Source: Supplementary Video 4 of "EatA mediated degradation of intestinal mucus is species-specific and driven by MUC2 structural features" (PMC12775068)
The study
The authors ask how EatA, a serine protease secreted by enterotoxigenic E. coli, acts on MUC2, the main structural protein of intestinal mucus. They use recombinant proteins, structural modelling and live imaging of mucus on mouse and human colon tissue.

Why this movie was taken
It is the treatment control for the ex vivo mucus assay in MUC2+/Muc2-/- mice, which carry human MUC2 and lack mouse Muc2. Distal colon was mounted horizontally in a perfusion chamber at 37 °C and imaged as confocal z-stacks, shown here from the side in one panel. Cyan: tissue, stained with the DNA dye Syto9. Red: 1 µm fluorescent beads, in the size range of bacteria, added on the apical side to show the top of the mucus. The mucus itself is not labelled. The main text describes this control as without EatA; the methods mention the non-catalytic variant H134R for controls, so the exact treatment is unsure. The printed clock runs from 0:00 to 20:14 (min:s). Scale bar 50 µm.

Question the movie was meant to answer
Where do the beads lie relative to the tissue surface over time when no active EatA is present?

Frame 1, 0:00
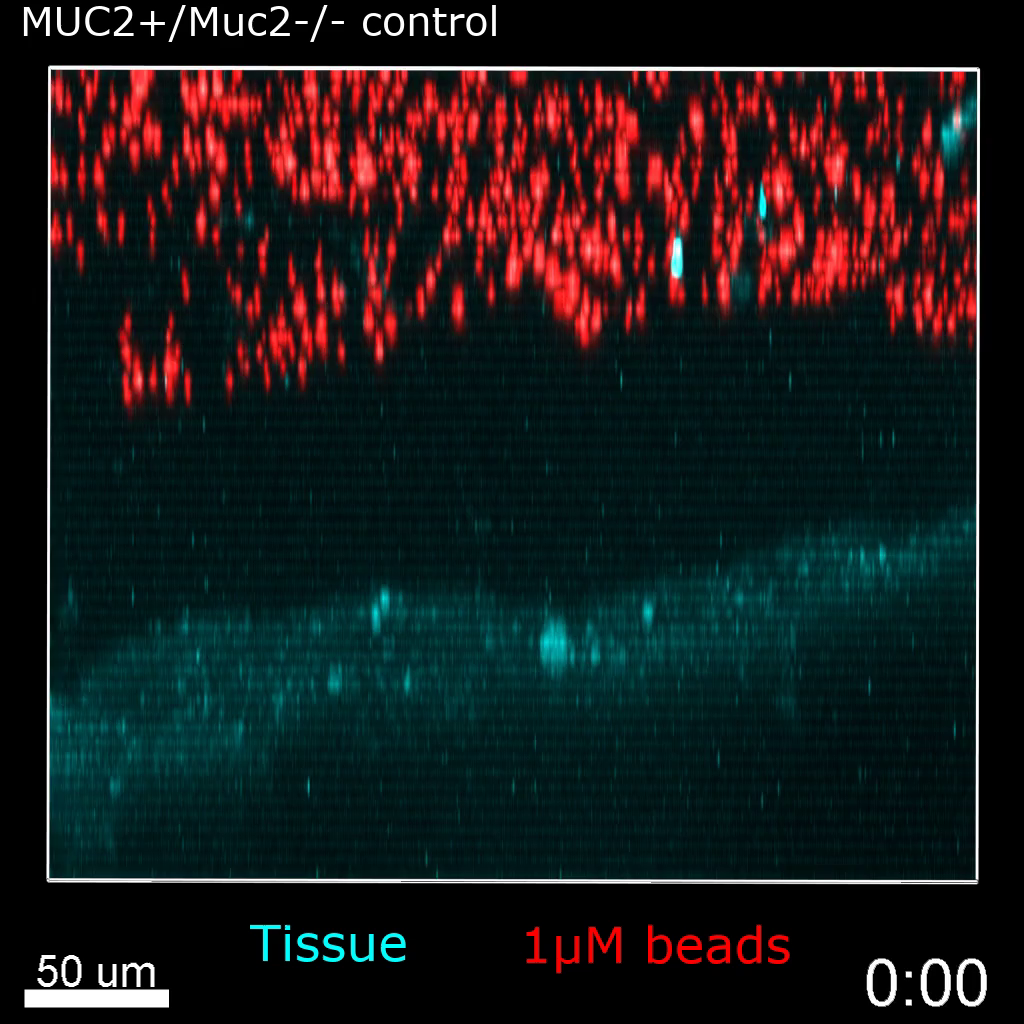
Distal colon epithelium lies under a mucus gel that the frame shows only by what it keeps out. Goblet cells secrete MUC2, here the human protein in place of the mouse one, whose disulfide-linked polymers form a hydrated network. In healthy distal colon, the mucus next to the epithelium is known to be dense enough to exclude bacteria, and continued secretion renews it from below. The 1 µm beads stand in for bacteria: they can settle only as far as the gel's pores allow. EatA is being tested as a protease that cuts MUC2, which could open this network; this control asks whether the barrier holds without active enzyme.

At the start the barrier excludes beads across the whole field. The Syto9-stained mucosa slopes and is separated from the lowest beads by a bead-free zone of roughly 65–90 µm over most of its length, wider at one edge where beads are sparse. That empty band is best read as intact, impenetrable mucus. The bead front is uneven, probably following the gel's own relief, and the beads extend far above it, so some may be held in looser mucus or still be settling. A few Syto9-positive bodies among the beads are probably shed cells or debris. One time point cannot show whether the front is stable.

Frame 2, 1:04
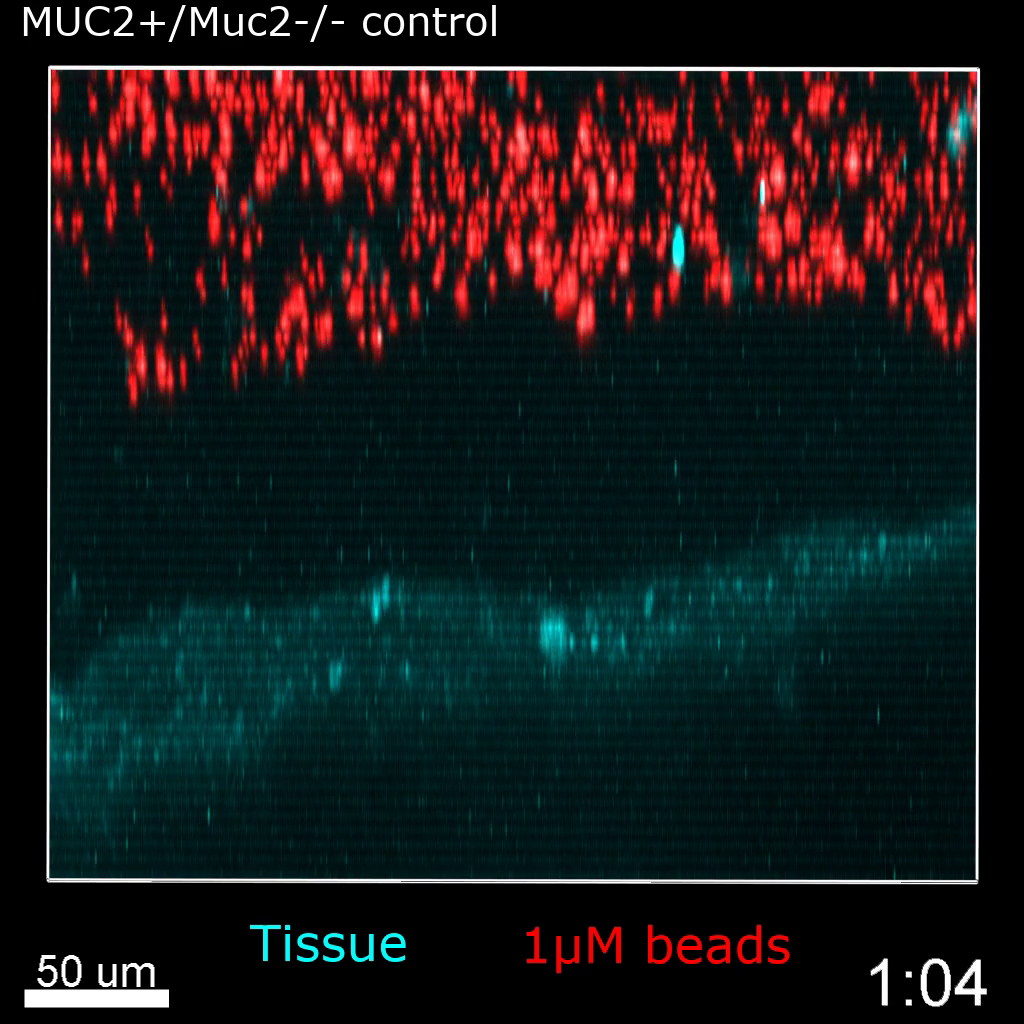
The mucus barrier holds through this first minute, with no sign of beads working into the gel, although the epithelium moves a little closer to them. The mucosa rises by about 3 µm, while the bead front rises only 1–2 µm on average, so the bead-free zone loses roughly 2 µm over most of its length. At the right margin the lowest beads sink slightly as the mucosa rises, and the zone there thins by about 5 µm. Because the tissue supplies most of the change, stage drift or relaxation of the mounted colon explains it better than penetration; at the right margin, beads sliding sideways along the sloping front are also possible. Mucus growth would have widened the zone.

The bead front keeps its dips and peaks. Free 1 µm beads in water would wander several micrometres in a minute and blur that outline, so some of the lowest beads are probably held by the gel, though many individual beads have already changed place. Beads farther from the tissue rearrange more, consistent with looser mucus or fluid there. One minute is still too short to judge long-term stability.

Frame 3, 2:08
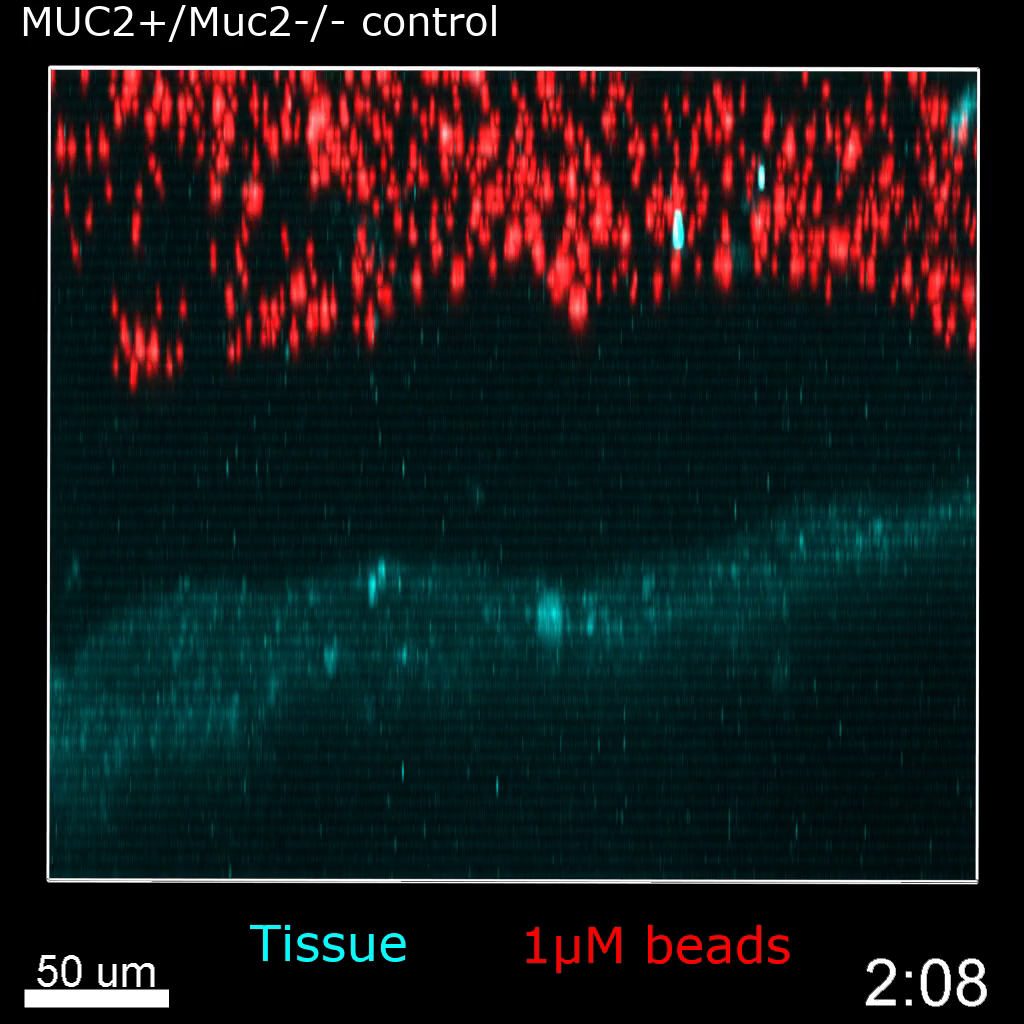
The mucus barrier is still holding at two minutes, and the preparation is moving as one body. The mucosa's brightest Syto9-positive spot, the Syto9-positive bodies among the beads and the lowest bead clusters beneath the left and central front all rise by about 5–7 µm, roughly twice the previous minute's shift. Because the tissue itself rises, stage drift, or lifting or relaxation of the mounted colon, explains this better than new MUC2 secretion, which would push the beads away from the cells.

The deepest central cluster stays recognisable and moves only about 3 µm sideways, strengthening the view that gel holds these beads. Higher up, beads continue to rearrange, as expected in looser mucus or fluid.

At the right edge the lowest beads rise little, if at all, while the mucosa rises, so the bead-free zone may be a few micrometres thinner there. Beads shifting into view could produce that, so it is not yet evidence of penetration.

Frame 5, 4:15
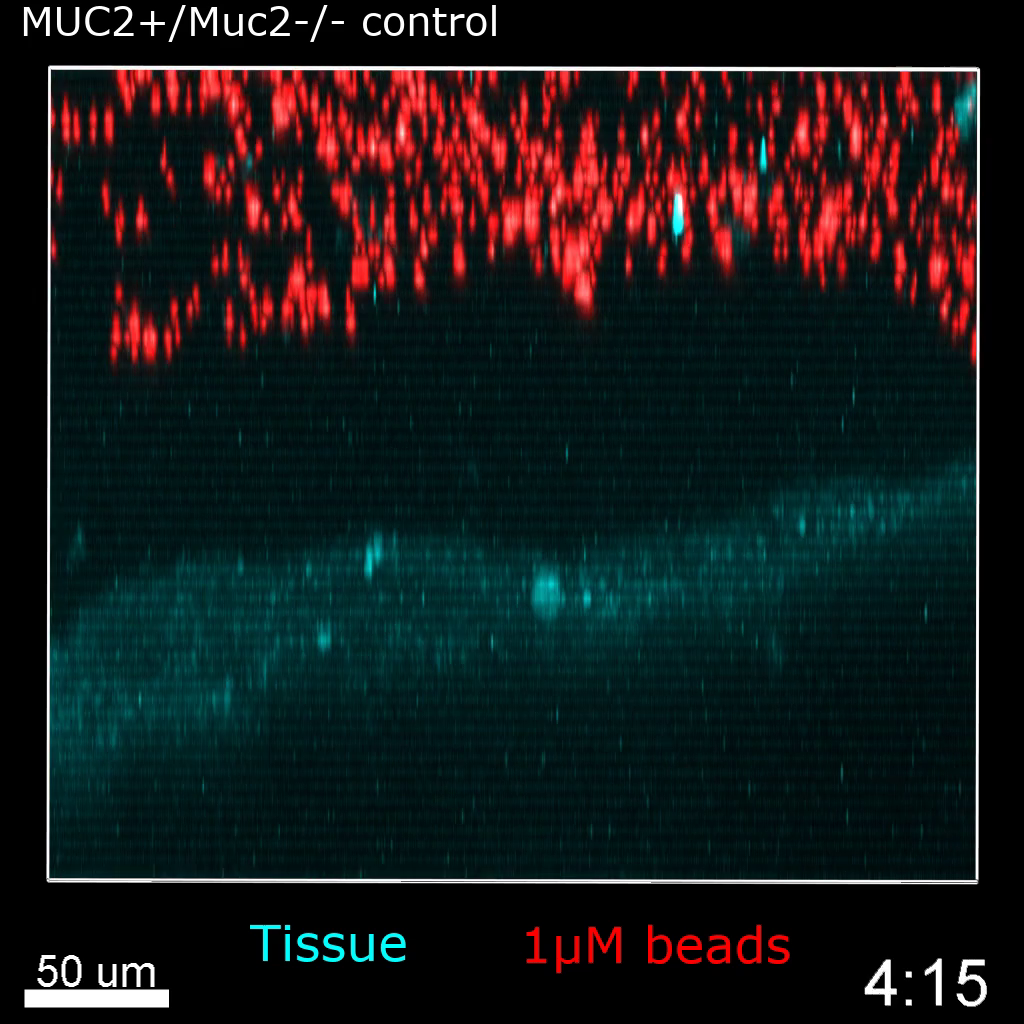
The mucus still keeps beads off the epithelium, but tissue and bead front no longer move entirely as one, which qualifies the earlier reading. Tissue landmarks, including the brightest Syto9-positive cell or nuclear cluster, rise about 8–9 µm. The left bead clusters nearly keep pace, while the central cluster rises only 4–5 µm, almost all in the first half of the interval. The bead-free zone therefore loses roughly 4 µm centrally but remains about 80 µm deep below that cluster.

Near the right edge the loss is clearer: the mucosa rises while the lowest beads stay level or sink slightly, leaving roughly 35 µm between them. Because the tissue supplies most of this narrowing, mild squeezing or sliding of soft gel over a lifting mucosa is my preferred guess; local bead settling or beads entering the view remain possible. The central cluster keeps its form, and no beads stream into the gel, so widespread loosening of the MUC2 network is not evident.

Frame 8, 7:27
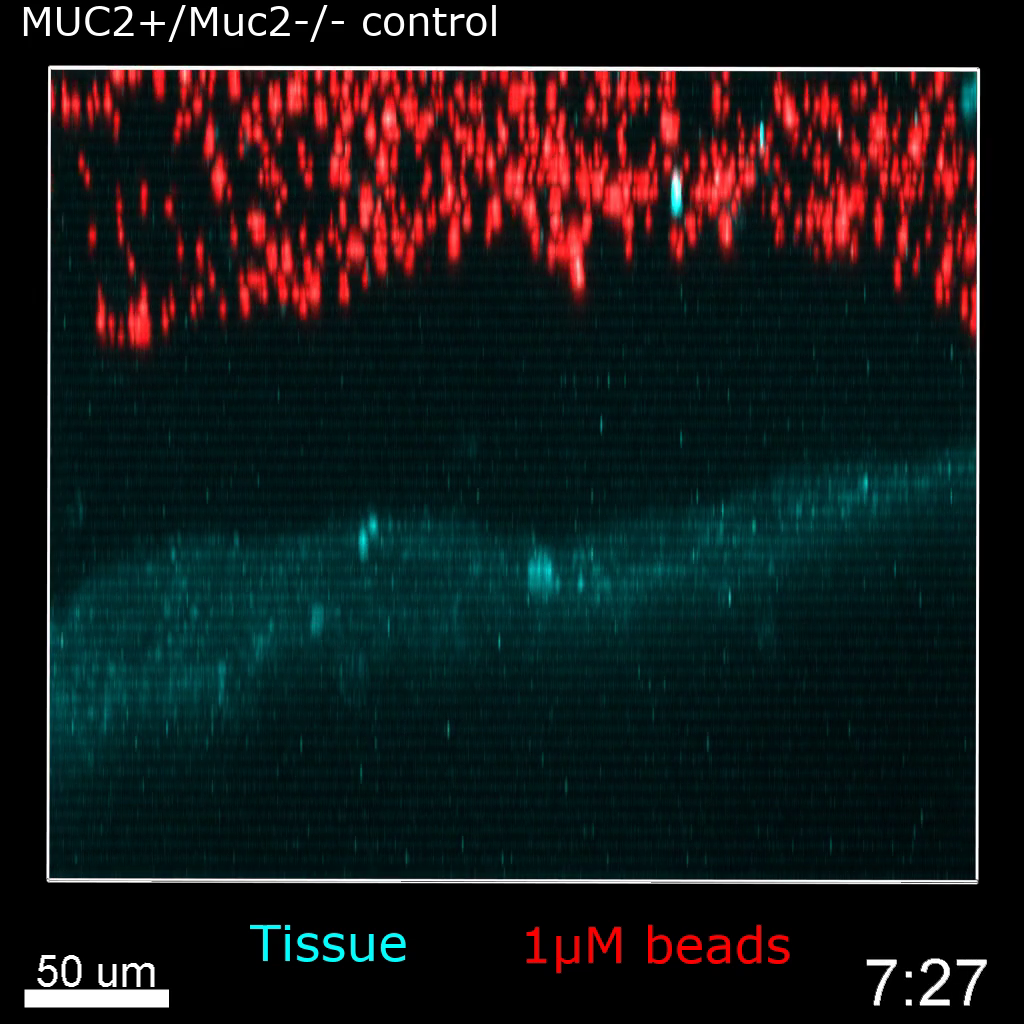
The barrier is holding, and over these three minutes mucosa, gel and bead front again move largely together. Tissue landmarks, the central bead cluster and the brightest Syto9-positive body among the beads each rise about 5–8 µm, and several of them also shift slightly sideways in the same direction. The bead-free zone under the central cluster therefore stays about 80–85 µm deep. This is slower than the rise in the previous two minutes, consistent with a mounted tissue or stage that is settling.

At the right edge the lowest beads rise about as much as the mucosa, leaving roughly 35–40 µm. The earlier thinning there has not continued, which argues against steady bead penetration and weakens my guess of ongoing squeezing. The leftmost cluster lags by about 2–3 µm and shifts sideways, so the gel probably deforms a little locally. Higher beads still rearrange, and the bead-poor pocket above the front left of centre begins to fill, probably as beads settle toward the gel. None move into the exclusion zone, so the MUC2 network remains closed to 1 µm particles.

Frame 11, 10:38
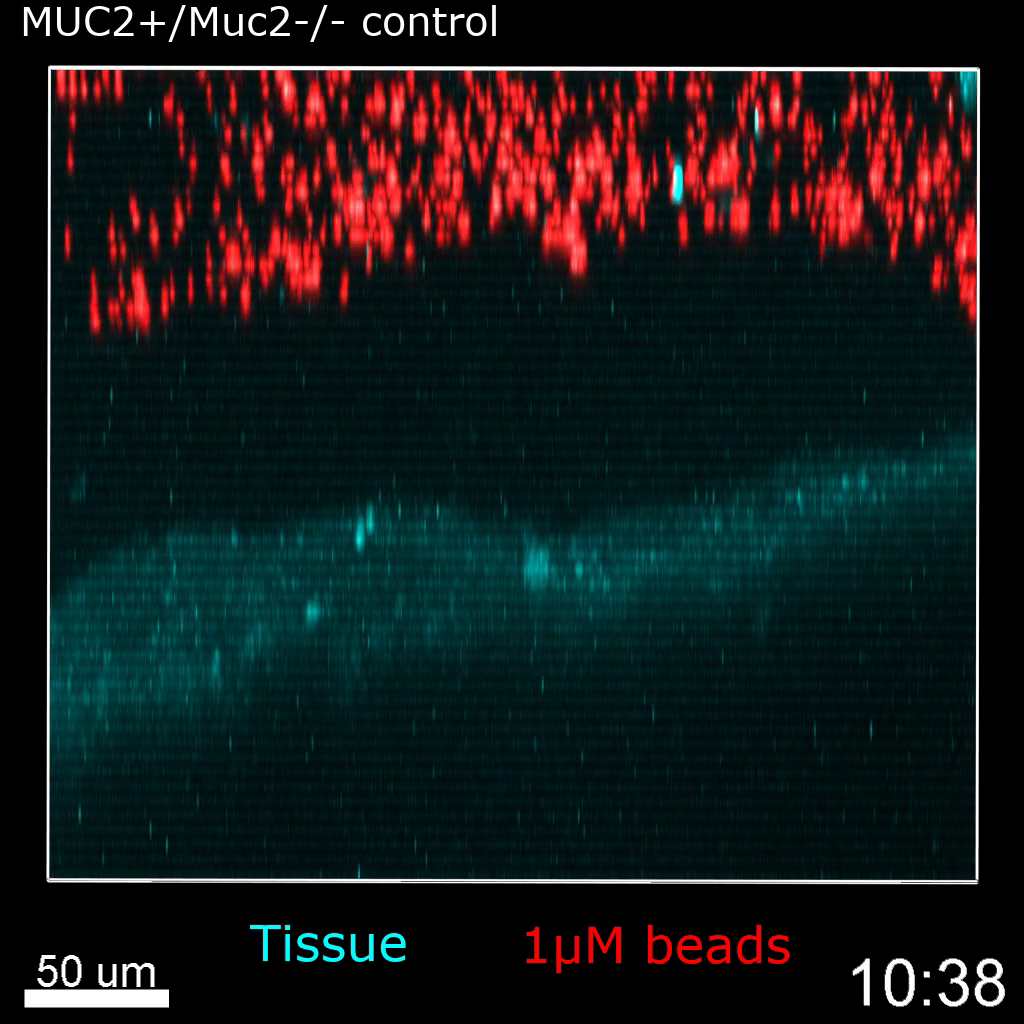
The bead-excluding mucus layer stops thinning and becomes slightly deeper, the reverse of what penetration would produce. The mucosa's rise slows to about 2–3 µm, while the bead front rises about 4 µm on average and 5–7 µm at the central tip and along parts of the right side. The average zone gains only about 1 µm, but it gains roughly 4 µm beneath the central tip, where the earlier narrowing is undone.

Where beads move away from the cells, stage drift alone cannot explain it. The gel may be recoiling from earlier squeezing, or expanding as secreted MUC2 hydrates; mouse colon mucus is reported to grow by about 2 µm per minute (PMC11045866). Growth remains a guess: some front beads left of centre barely rise, and the average change is small beside the beads' vertical blur.

Beads gather on the left half of the front, within about 35 µm above it, and thin out higher above its far left end. Settling onto the gel would do both: beads come down from looser mucus or fluid, stop at the dense network and pile up. None enter the protected zone.

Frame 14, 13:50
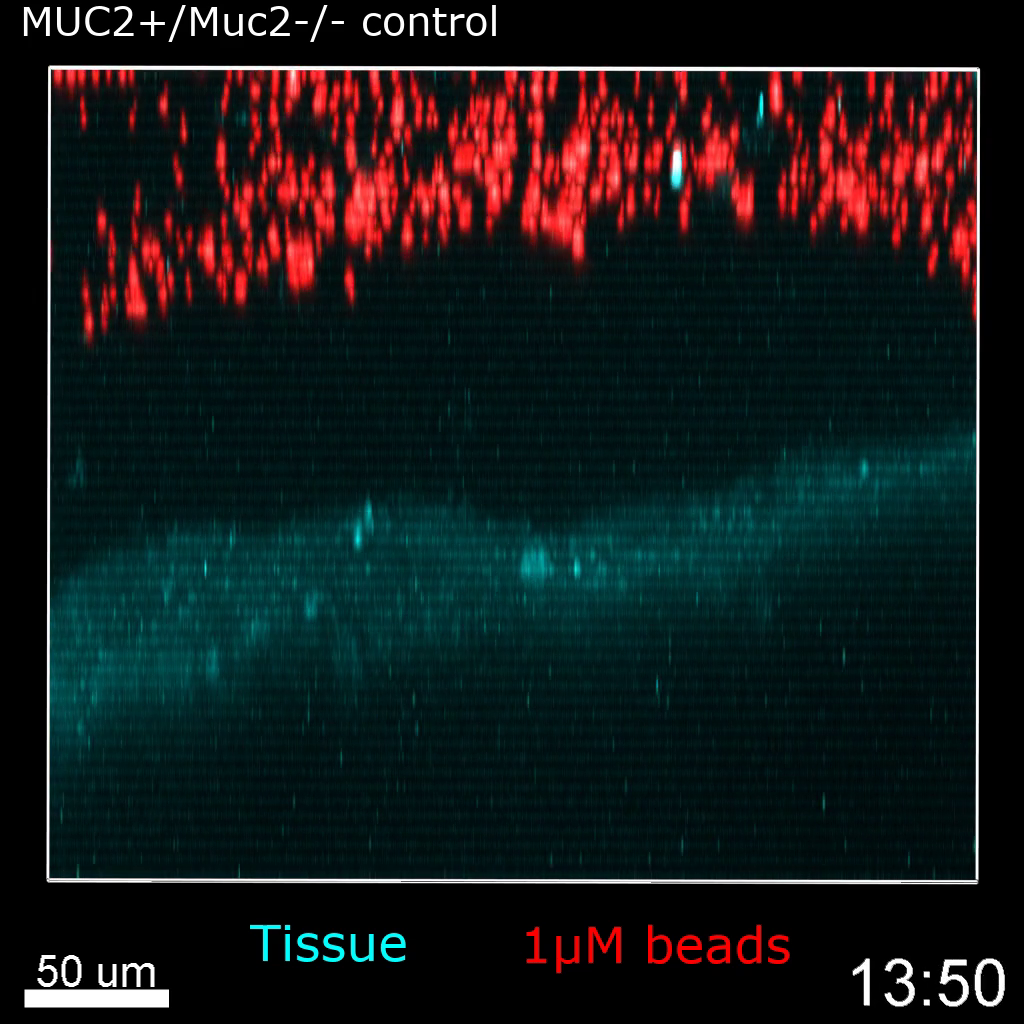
The mucus barrier now deepens along almost its whole length, the clearest widening so far. Tissue landmarks rise only about 1 µm, while the bead front rises 4–5 µm on average, so the bead-free zone gains about 3 µm, roughly 1 µm per minute, across left, centre and right alike. A faint Syto9-positive body inside the zone near the left edge rises about 6–8 µm, well ahead of the tissue below it. Both fit gel moving outward from a nearly still epithelium, as secretion and swelling of MUC2 would produce; reported growth of mouse colon mucus is about 2 µm per minute (PMC11045866). Elastic recoil of gel compressed earlier remains possible. The gel moves unevenly: one low bead left of centre barely rises, and the lowest bead at the far left sits slightly deeper, either displaced or newly in view.

Beads keep gathering just above the left front, while the space above its far left end stays sparse. Free beads have probably settled onto the gel and stopped there. If the beads are polystyrene, they would sink about 2 µm per minute in water, enough to cover tens of micrometres by now. Instead the front holds well above the epithelium and is even moving away, so the MUC2 gel is most likely supporting it.

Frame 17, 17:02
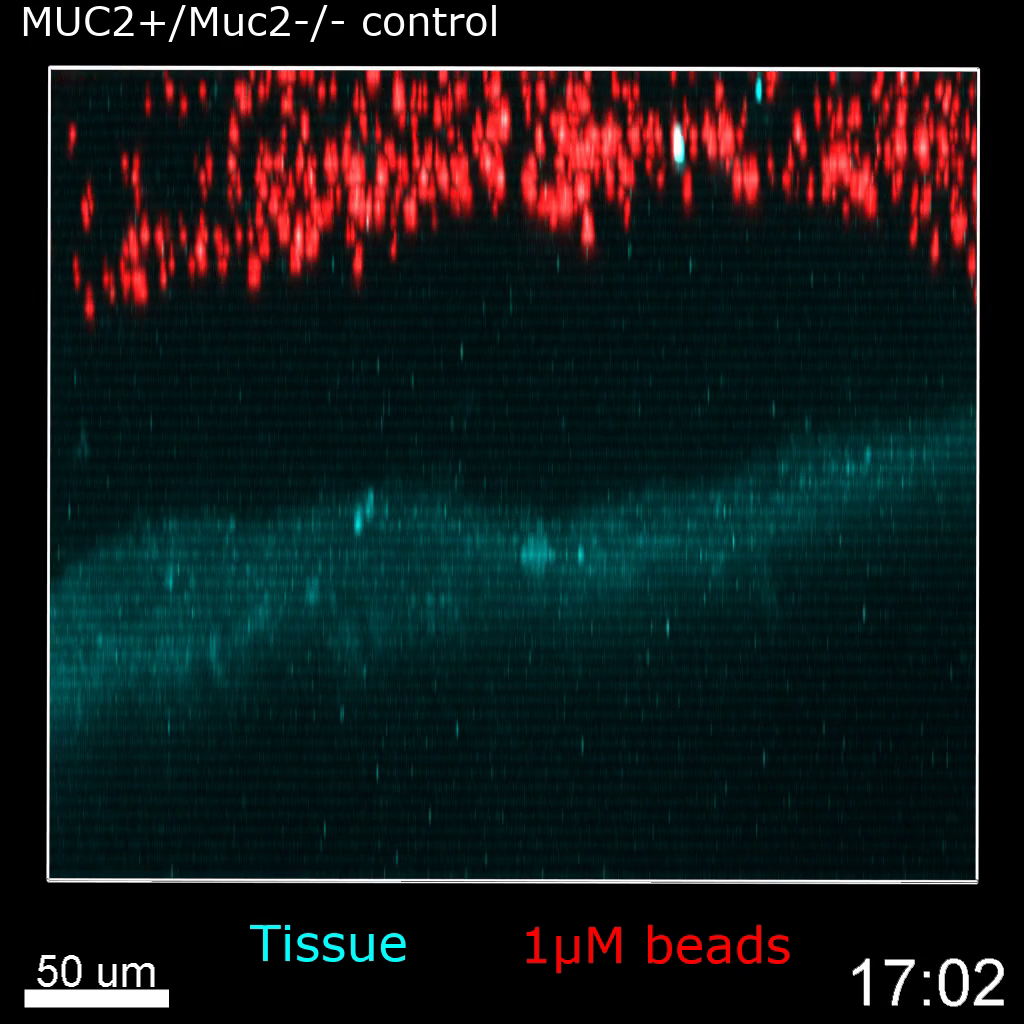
The MUC2 barrier still holds at 17 minutes, and no beads enter the protected zone. Tissue landmarks rise again by about 3–5 µm, mostly near the start and the end of the interval. The central bead cluster rises about as much, and the isolated low bead left of it slightly more, about 6 µm, so the zone beneath the central tip stays nearly constant and the deepest bead at the right margin stays near 40 µm. Along the whole front the zone still gains about 2 µm, so slow outward movement of the gel probably continues, at a lower rate than before.

The central cluster and isolated bead also slide sideways by about 2–4 µm, while the tissue below does not. Gel between them is probably shearing slightly, perhaps under gentle fluid motion or tissue lift. The brightest Syto9-positive body above does not follow this slide and rises almost 9 µm, about twice as far as tissue and cluster, so layers of mucus at different depths move differently. The cluster's preserved outline fits a soft but connected network that deforms without opening pores large enough for bacteria-sized particles.

